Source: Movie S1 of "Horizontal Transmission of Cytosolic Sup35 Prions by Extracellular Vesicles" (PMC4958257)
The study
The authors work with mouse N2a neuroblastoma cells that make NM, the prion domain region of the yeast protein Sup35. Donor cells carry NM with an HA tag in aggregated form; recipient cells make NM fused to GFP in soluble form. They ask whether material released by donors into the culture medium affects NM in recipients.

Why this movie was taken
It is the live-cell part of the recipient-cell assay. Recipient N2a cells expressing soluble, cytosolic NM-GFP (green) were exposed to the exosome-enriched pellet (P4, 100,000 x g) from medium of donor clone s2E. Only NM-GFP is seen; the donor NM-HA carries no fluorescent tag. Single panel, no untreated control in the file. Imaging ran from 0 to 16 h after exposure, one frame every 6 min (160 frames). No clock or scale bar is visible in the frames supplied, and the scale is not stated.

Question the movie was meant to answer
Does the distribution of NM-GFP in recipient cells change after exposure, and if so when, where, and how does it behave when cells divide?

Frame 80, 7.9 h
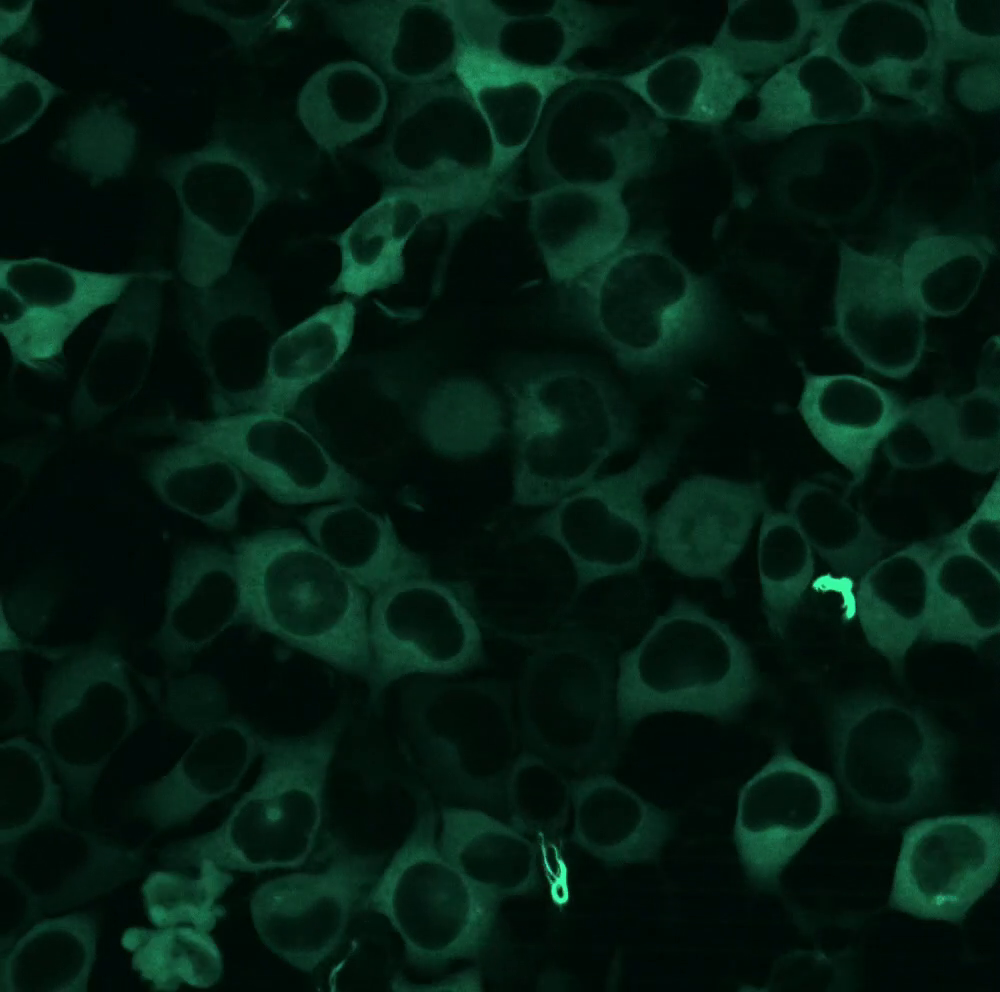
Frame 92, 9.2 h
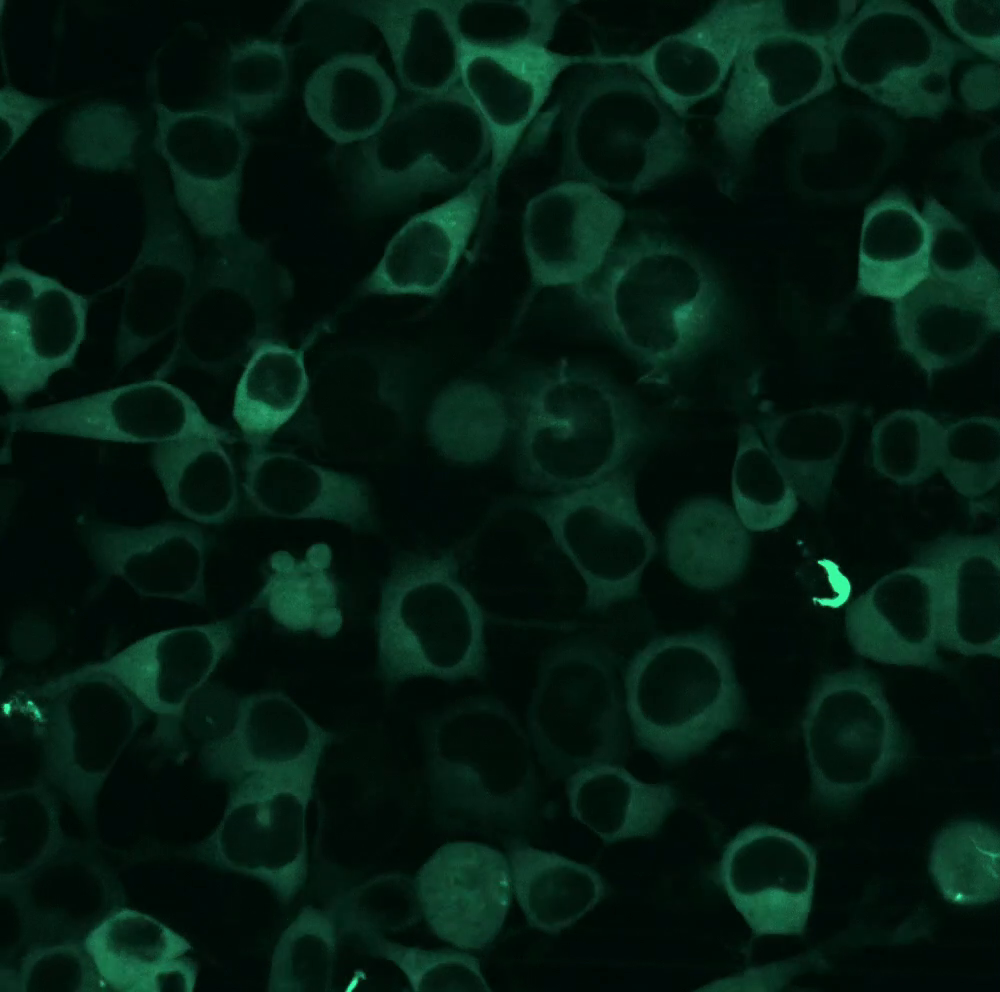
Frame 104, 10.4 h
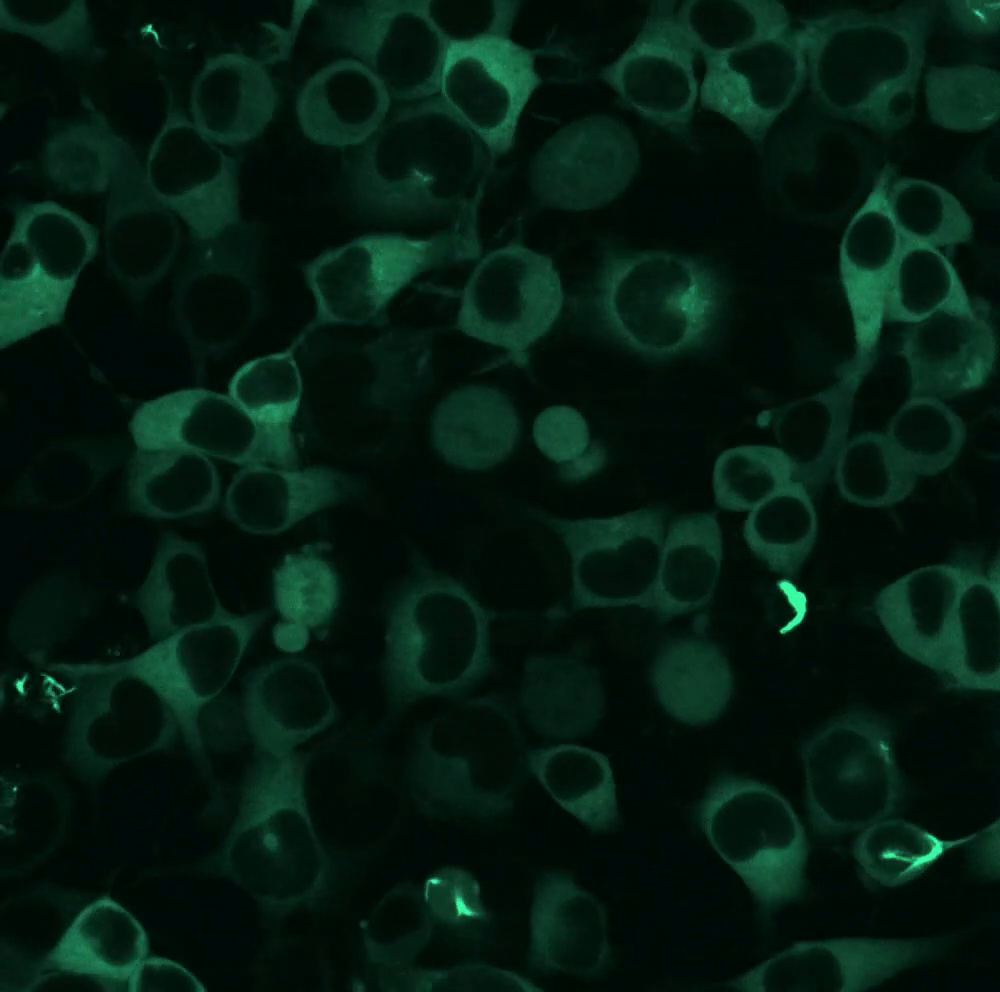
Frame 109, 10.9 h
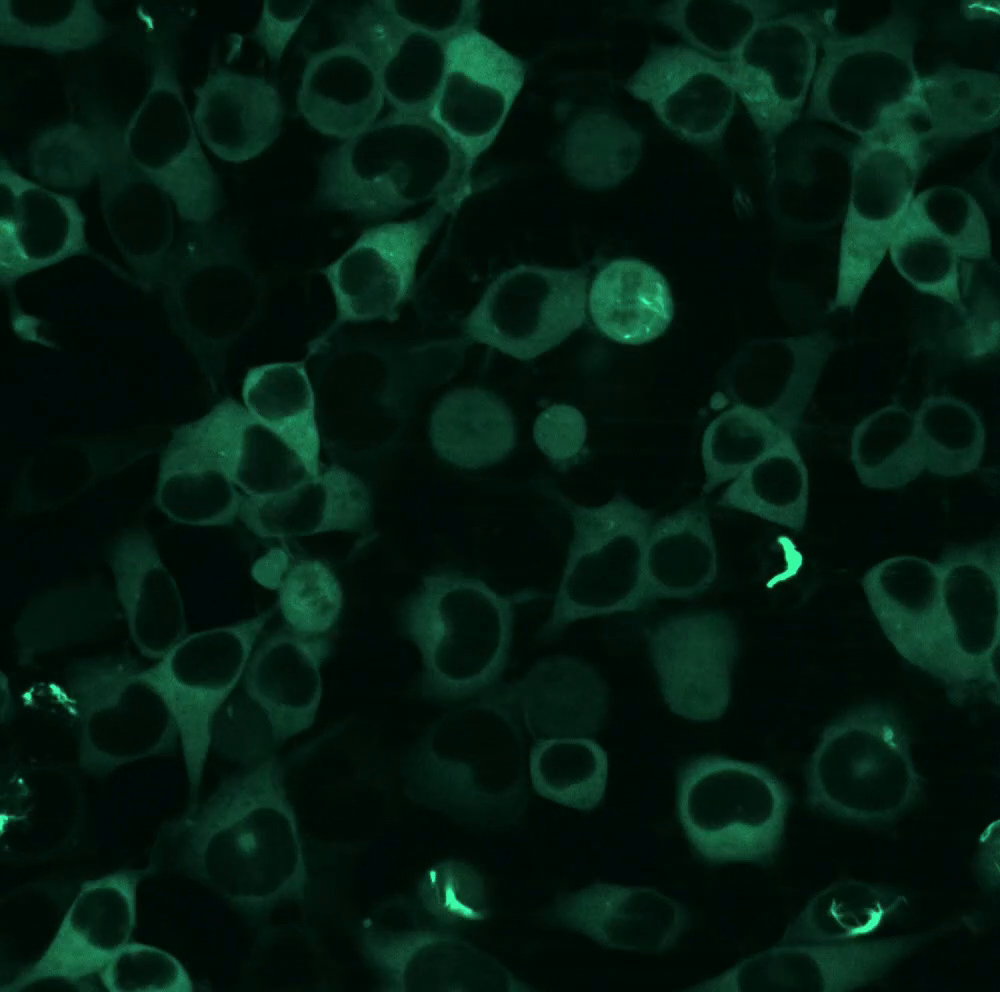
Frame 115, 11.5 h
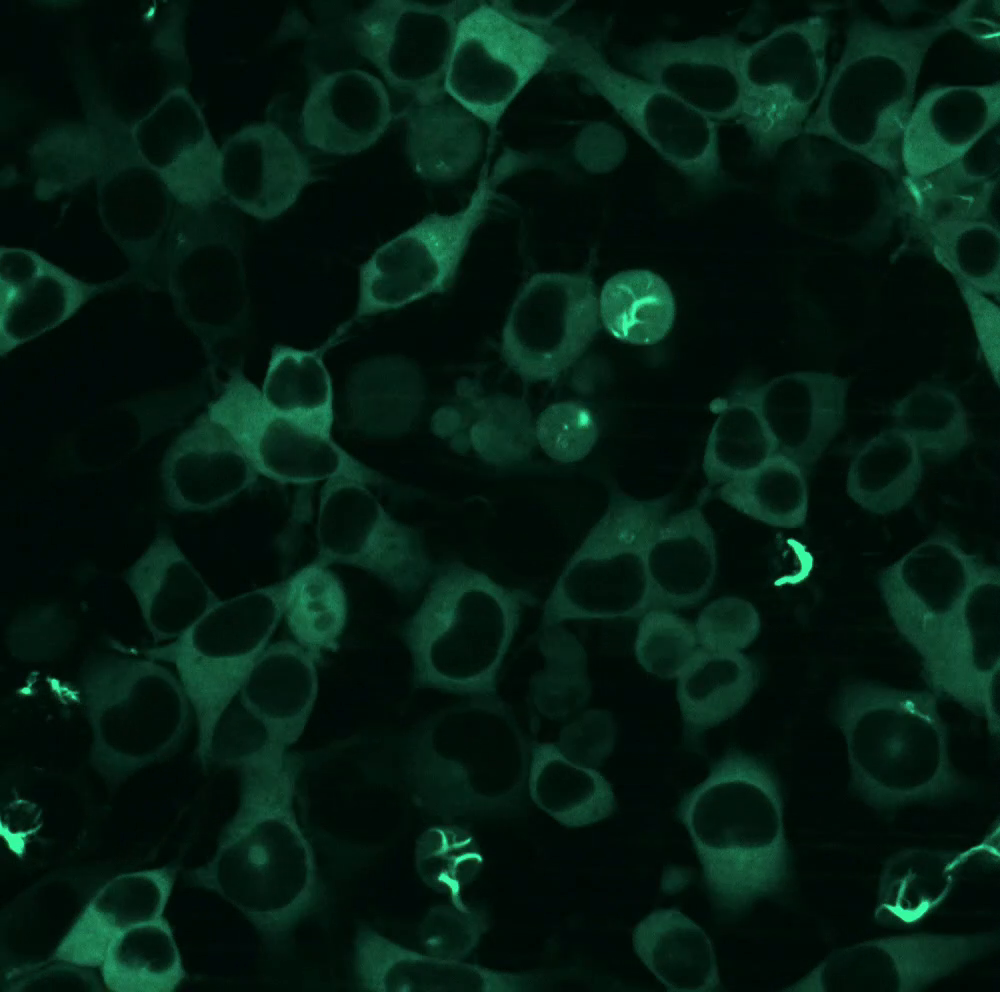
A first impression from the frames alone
Several parallel chromosome-like bars in a stalled, blebbing mitotic cell that exits undivided. Seen: this cell has a star-shaped NM-GFP spot at the centre of its nucleus at 7.2-7.9 h, then loses nuclear exclusion. From 9.6 to 12.3 h the close-ups repeatedly show two or three roughly parallel bars that exclude NM-GFP, while large blebs come and go. By 13.2-13.7 h a single small cell with a lobed or divided nucleus occupies the place. The notes record the long mitosis but not the bars. Inference: several metaphase plates or separated chromatin masses in a multipolar, probably polyploid division, ending in slippage. No clear aggregate is visible during the stall, so a visible aggregate is not needed for this failure.

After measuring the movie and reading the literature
Stalled dividing cell with broken-up chromosome row
In one cell of ten followed, division stalled for about four and a half hours with the chromosomes in separate blocks, and the cell more likely split out of view than stayed whole as first thought, although the split itself was not seen.

Four tests this finding needs cannot be run: a DNA label for the bars, a spindle label for multipolarity, a z-stack for a hidden daughter, and an untreated culture for cause. What follows concerns one cell.

Seen: a large cell with a star of NM-GFP in its nucleus loses nuclear exclusion at frames 80-82 and regains none until about 126, some 4.5 h. Of ten mitotic cells followed, seven took 0.9-1.5 h by eye; two others were also slow, about 10 h and 2.4 h. A long mitosis is therefore not unique to this cell.

The dark bars are real and were repeated in 1 of 10 cells. Three dips along the dark axis occur in 7 of its 38 frames, 1 of 75 frames in the seven ordinary mitoses, and 0 of 109 usable frames in the two other slow cells. Most of its frames, 31 of 38, do not reach three dips, and several ordinary metaphases show hardly any plate, so the contrast is suggestive rather than strict. The bars are best described as short blocks in one row about a plate long, sometimes zigzag, not several parallel plates. They gather into a ring and then a lobed nucleus at 123-132, which makes chromatin by far the likeliest identity.

'Exits undivided' is doubtful. The new nucleus measures 1,877-2,058 px at 137-142, against 4,666-6,220 px before; control mothers are 4,364-5,204 px and control daughters 1,217-2,750 px. A second small cell with a similar branched nucleus enters the plane at 131-137. I infer a sister, at 0.65. Against it: no furrow was seen, the other cell already holds a fibril, the radius change is within a few pixels of earlier variation, and this nucleus later shrinks while a control daughter's grew. A third product is possible.

No aggregate is visible in this plane during the stall, as the reader said; fibrils follow soon after. Another slow cell shows fibrils while still round, and the slowest shows none in plane. These few cells cannot connect aggregation and delay.

The source paper does not report the delay or the bars; all its figures and supplementary figures were viewed. The nearest opened paper, PMC2289843, already describes prolonged multipolar metaphase with shifting plates and abrupt exit. What remains new is a single N2a example, without a shown cause.

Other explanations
1. Slippage to one undivided nucleus (first reader). For: one product in plane at 128-130; cytoplasm lost as blebs; second cell not proved to be sister. Against: nucleus is the size of ordinary daughters, and a matched partner appears. 0.25.
2. Three or more products, or uneven chromatin. For: large mother nucleus, small product nuclei that do not grow, zigzag at 106-108. Against: two equal nuclei seen, no third found. 0.25, overlapping with the main reading.
3. One normal plate looking segmented through tilt or spindle fibres. For: blocks lie in one row of plate length; 31 of 38 frames lack 3 dips. Against: 3 dips in 1 of 75 ordinary frames and 0 of 109 in the two other slow cells. 0.2.
4. Vacuoles or membrane folds. Against: blocks turn continuously into the nucleus at 123-132. 0.06.
5. Light damage or the pellet caused the stall. Seven of 10 cells under the same light and pellet divided in 0.9-1.5 h, but 3 of 10 were slow. Untestable here.
6. Aggregates too small to see caused it. For: fibrils appear soon after exit; slow cell G forms visible aggregates while still round, frames 112-119. Against: slow cell LONG showed none in plane; aggregates appear across the field at these times, so overlap may be chance. 0.1.

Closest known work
Nearest: PMC2289843 (opened). H2B-GFP HEK293 multipolar mitoses have a prolonged metaphase, plates change polarity several times, and 3 of 11 passed from complex metaphase to telophase without clear anaphase. Same: long stall, changing multi-block arrangement, abrupt exit. Differs: human cells, chromosome label, shorter (one example 88 min against ~4.5 h), no prion. What is left as new: only one mouse N2a example seen by GFP exclusion in a prion-seeded culture, with no shown link to the prion.
PMC2719800 (opened): multipolar prometaphases usually become bipolar; mitosis longer in a CIN line (SW620 64 min, HCT116 23 min). Same: delay with likely two-way exit. Differs: no persistent arrest or slippage seen there.
PMC3208627 (opened): tetraploid human and mouse cells often divide multipolarly.
PMC6721694 (opened): slippage and multipolar divisions after heat.
PMC4444126 (opened): blebbing near expected anaphase with disordered chromosomes under electric fields, less often in sham cells.
PMC12934672 (not opened, abstract only): tau biosensor cells with perinuclear aggregates; no mitotic arrest mentioned.

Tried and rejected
Dark-blob counting by threshold merged blocks and joined neighbours and blebs; not used. Profile dip counting undercounts staggered blocks, and a few very low minima (105, 107, 113, 125) are probably background inside the mask. Radius after frame 130 unusable. First sister test returned nothing, rerun. Rim brightness as a lineage mark is weak: the known sister pair A itself differs, 42-54 against 56-76. Slow cell G is thinly tested (14 of 24 frames usable). Searches on N2a multipolarity and on seeded aggregates delaying mitosis found no direct match.

